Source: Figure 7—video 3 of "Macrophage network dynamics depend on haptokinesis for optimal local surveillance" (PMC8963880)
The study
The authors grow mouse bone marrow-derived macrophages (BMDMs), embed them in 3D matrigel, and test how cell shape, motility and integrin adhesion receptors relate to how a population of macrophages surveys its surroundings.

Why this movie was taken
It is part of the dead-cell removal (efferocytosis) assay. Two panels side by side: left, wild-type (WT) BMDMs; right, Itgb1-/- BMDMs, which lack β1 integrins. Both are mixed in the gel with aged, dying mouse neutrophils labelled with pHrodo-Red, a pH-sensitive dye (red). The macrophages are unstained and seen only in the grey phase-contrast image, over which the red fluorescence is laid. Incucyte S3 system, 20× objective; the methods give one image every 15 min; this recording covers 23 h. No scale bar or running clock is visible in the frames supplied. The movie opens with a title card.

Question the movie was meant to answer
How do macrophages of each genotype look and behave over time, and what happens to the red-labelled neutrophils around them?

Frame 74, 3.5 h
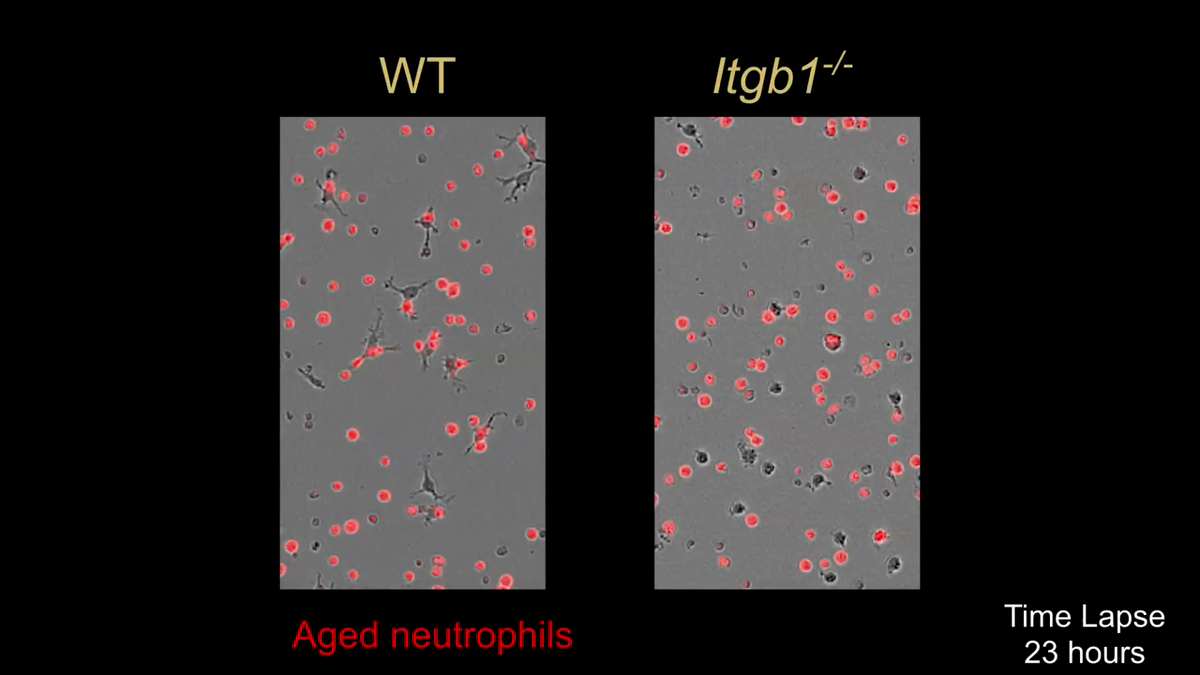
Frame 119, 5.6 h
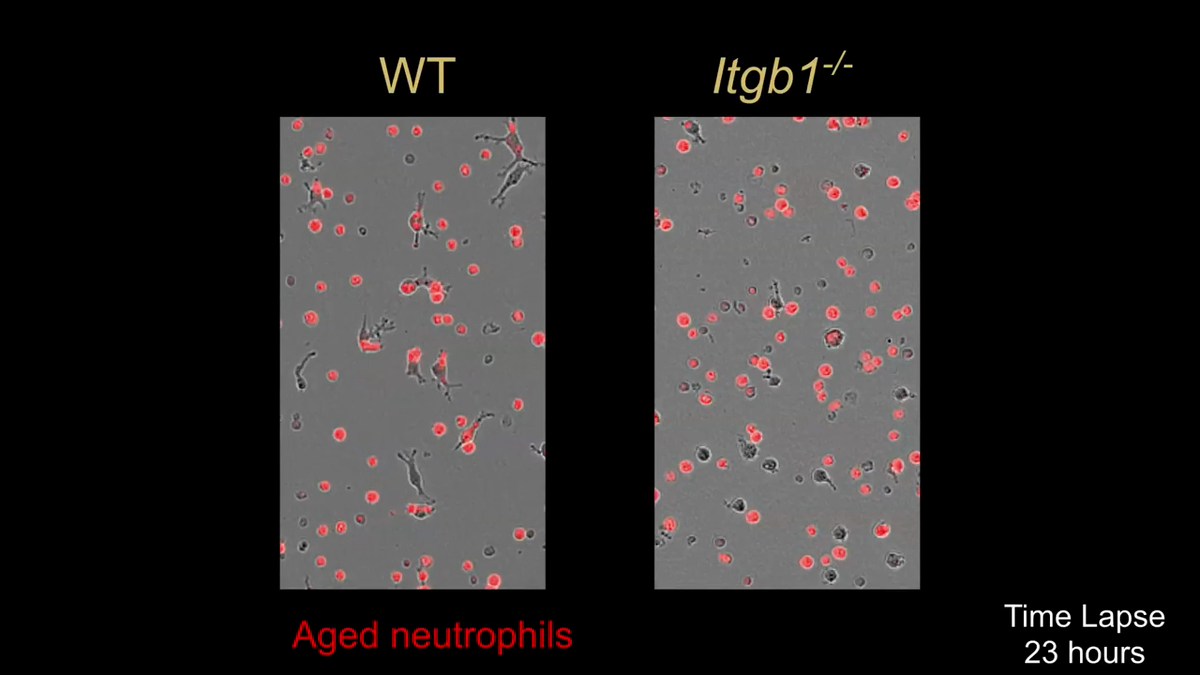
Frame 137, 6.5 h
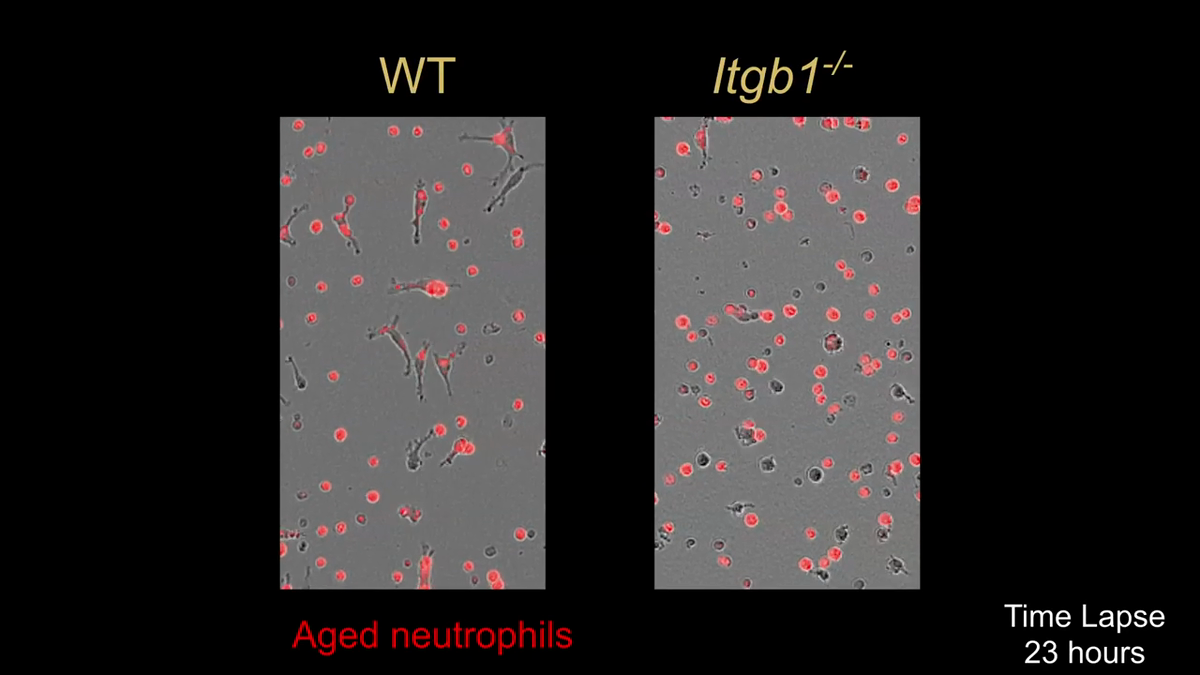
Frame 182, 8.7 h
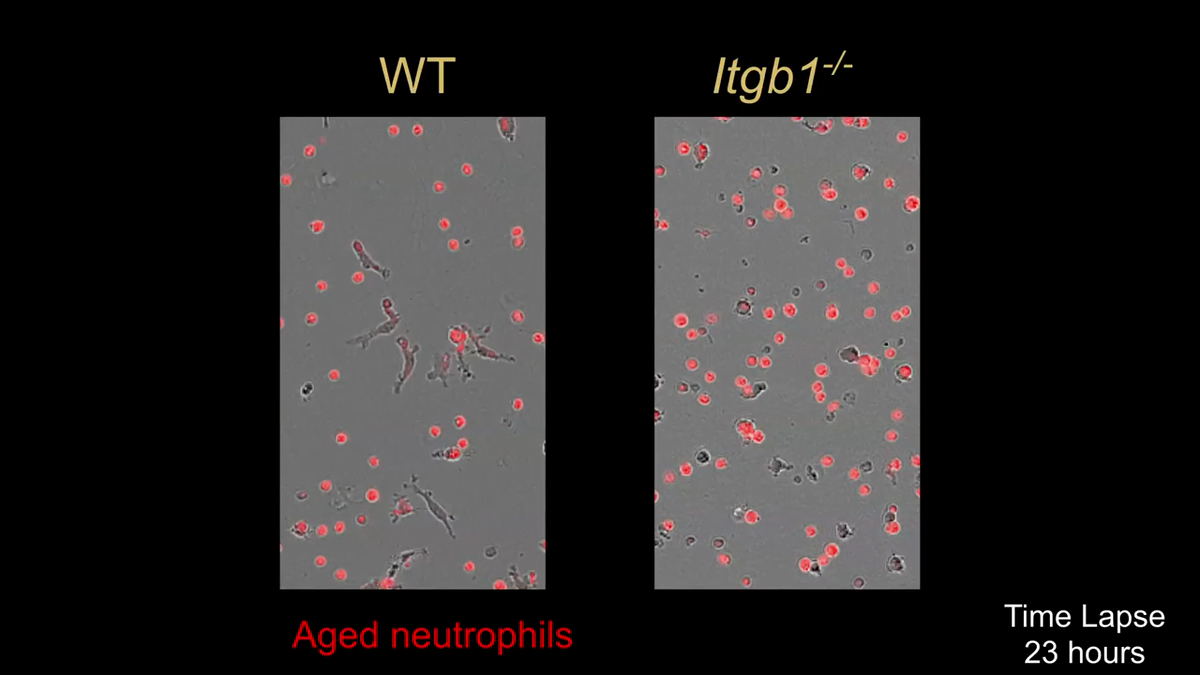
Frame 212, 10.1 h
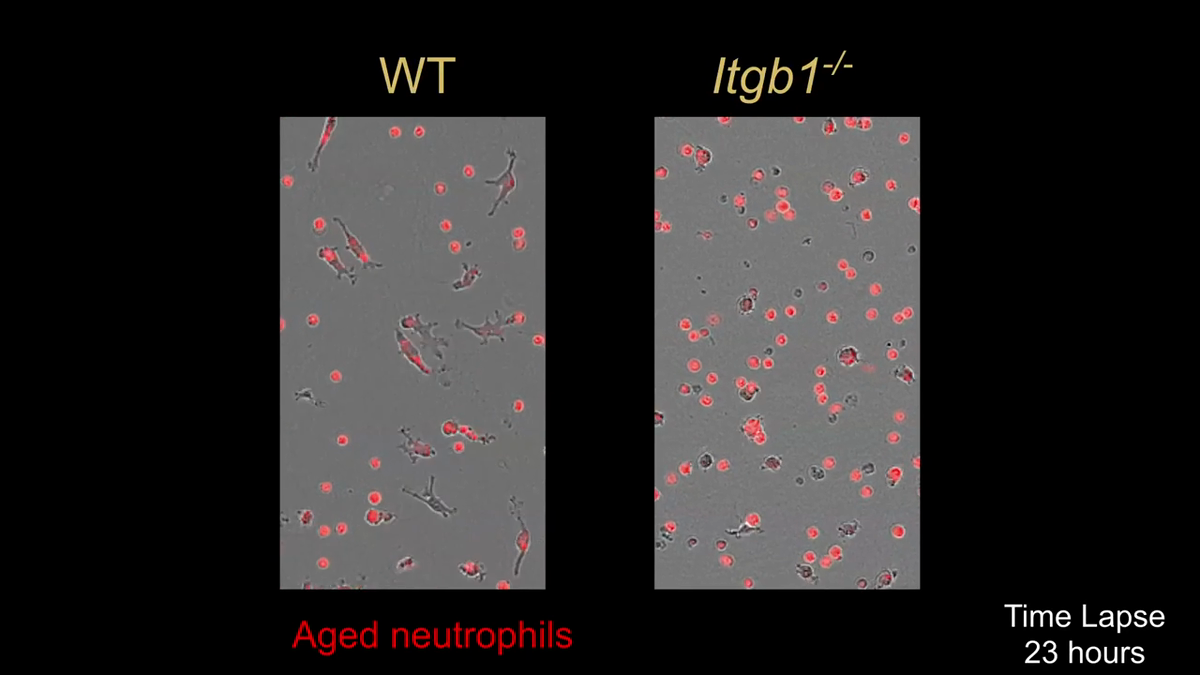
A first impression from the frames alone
Two knockout macrophages leave large bright neutrophils they touch and instead eat smaller or weakly labelled bodies. The first macrophage starts pressed between two bright neutrophils. It extends away from both, rounds up over two weakly labelled bodies, and by about frame 247 has also taken a small weak body and holds a bright internal mass. Both original neutrophils are still in place at the end. The slender macrophage clings to a larger neutrophil, leaves it, then takes smaller or weaker bodies; the large one also survives to the end. Limited reach cannot explain this, because the refused prey was closest. Possible explanations (inference) are a size limit on engulfment when the cell has little grip, a preference for more degraded corpses or fragments, or bright neutrophils that do not yet show eat-me signals. Two cells are few, and other knockout cells do take bright neutrophils.

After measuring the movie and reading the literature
Two knockout macrophages spared neutrophils that later shrank
Two macrophages lacking β1 integrin touched three large bright neutrophils without eating them and took smaller bodies instead; all three neutrophils shrank abruptly hours later, which suggests, but does not prove, that they were not yet dead when touched rather than too big.

No death stain exists for this movie, and contacts were scored by eye in one field per genotype, so the cause below is inferred.

The first reader saw two macrophages lacking β1 integrin leave large bright neutrophils they touched and eat smaller bodies. This is there, for 2 of 2 cells and 3 of 3 neutrophils. Cell 1 starts wedged between two neutrophils, stretches over one, lets go after about two hours and closes over two dim bodies. These carried less than a tenth of the spared neutrophils' red signal. Cell 2 clings on and off to a large neutrophil, leaves, and takes small bodies, then later goes to an ordinary bright but small one. Time is counted from 93 distinct images.

What was missed: all three spared neutrophils later shrink abruptly, from about 14-15 to 12-13 pixels across. Neutrophils fall into a large and a small class, and many large ones turn small during the first hours. Large ones jitter more than small ones, even four that no macrophage touched (p = 0.001), and the jitter drops after shrinking. The simplest reading is that large ones are not yet dead. Size, brightness and state were therefore confounded in the original idea; brightness hardly changes at shrinkage.

Across the knockout panel, 0 of 5 clearly contacted large neutrophils were eaten before shrinking. One was held and dragged for over five hours, which excludes a depth illusion there; apparently the same macrophage then took a shrunken one. Five uptakes whose order could be read came after shrinkage. One wild-type macrophage also refused a large neutrophil for almost five hours.

Against this: shrinking is not enough. Cell 2 still touched its neutrophil for up to an hour after it shrank and left; another shrunken one waited nearly ten hours beside a macrophage; four small ones were touched without prompt uptake. Since most large ones shrink by about eight hours, late uptake would follow shrinkage anyway. Two large wild-type neutrophils were seized within an hour, in an unresolved state, so a β1-dependent limit on taking intact prey is not excluded. Wild-type sizes could not be traced.

The paper's text and figures for this assay, including all three supplements to Fig 7, count objects or corpses eaten and do not show refusals. That viable cells lack the bridging signals for uptake is known. The result is a small live example of a known rule, with a caution that some 'uneaten corpses' may not have been dead in the first hours.

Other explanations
1. Size or grip limit without β1 (about 15%). For: WT seized two large neutrophils early (2 events, state unresolved); round large WT objects fall 13 to 4 in 3 h while knockout stays about 19 to 5 h, though part of the WT fall is shrinkage (nos. 19, 31, 54). Against: 1 WT cell also refused (no. 45); prey taken later are only about 20% smaller across; a knockout cell fills with bright material (no. 47).
2. Chance: non-uptake on contact is common (about 15%). For: shrunken and small neutrophils are also ignored (S, 64, 45, 50, 55, 65). Only 5 clear contacts.
3. Preference for dim or degraded prey (about 7%). For: cell 1's first prey had about 7-35 times less signal. Against: brightness barely changes at shrinkage (98 to 92, 97 to 88, 96 to 90), and bright shrunken ones are eaten.
4. Different depth (about 3% as full cause; possible for R). Against: L deforms and 61 is dragged; plates were spun to one focal plane.
5. Drift, bleaching, display: rejected. Drift at most about 3.7 px, subtracted; shrinkage is cell by cell while neighbours keep their size.

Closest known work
Nearest opened: PMC4669813: Mer ligands bind annexin V-positive apoptotic cells and not viable annexin V-negative ones; tethering and engulfment are separable. Same: viable prey lack the signal. Differs: mainly flow and uptake assays. What is left as new is only a live 3D record of knockout macrophages holding neutrophils for hours without eating them before these shrink.
PMC8963880 (source, opened): same movie; reports reach-limited uptake.
PMC7612538 (opened): overburdened Drosophila macrophages fail to engulf necrotic debris on direct contact. Same: contact without uptake. Differs: cause is corpse load; cells 1 and 2 showed no red cargo.
Not opened, abstracts only: PMC4865731 (macrophages take apoptotic, not viable, stromal cells); PMC6396166 (BMDMs engulf apoptotic and necrotic thymocytes equally).

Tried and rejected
Automatic contact detection undercounted visible contacts (S 0.75 h, R zero), so contacts are by eye, unblinded. Its shrinkage finder mis-timed 37, 47 and 51 when macrophages covered them. Shape change and eccentricity did not consistently separate large from small. First drift estimate was corrupted, replaced in a check. WT size traces failed because tracks were lost after the first image. Brightness as the deciding factor was rejected. No uptake probability per contact was computed.

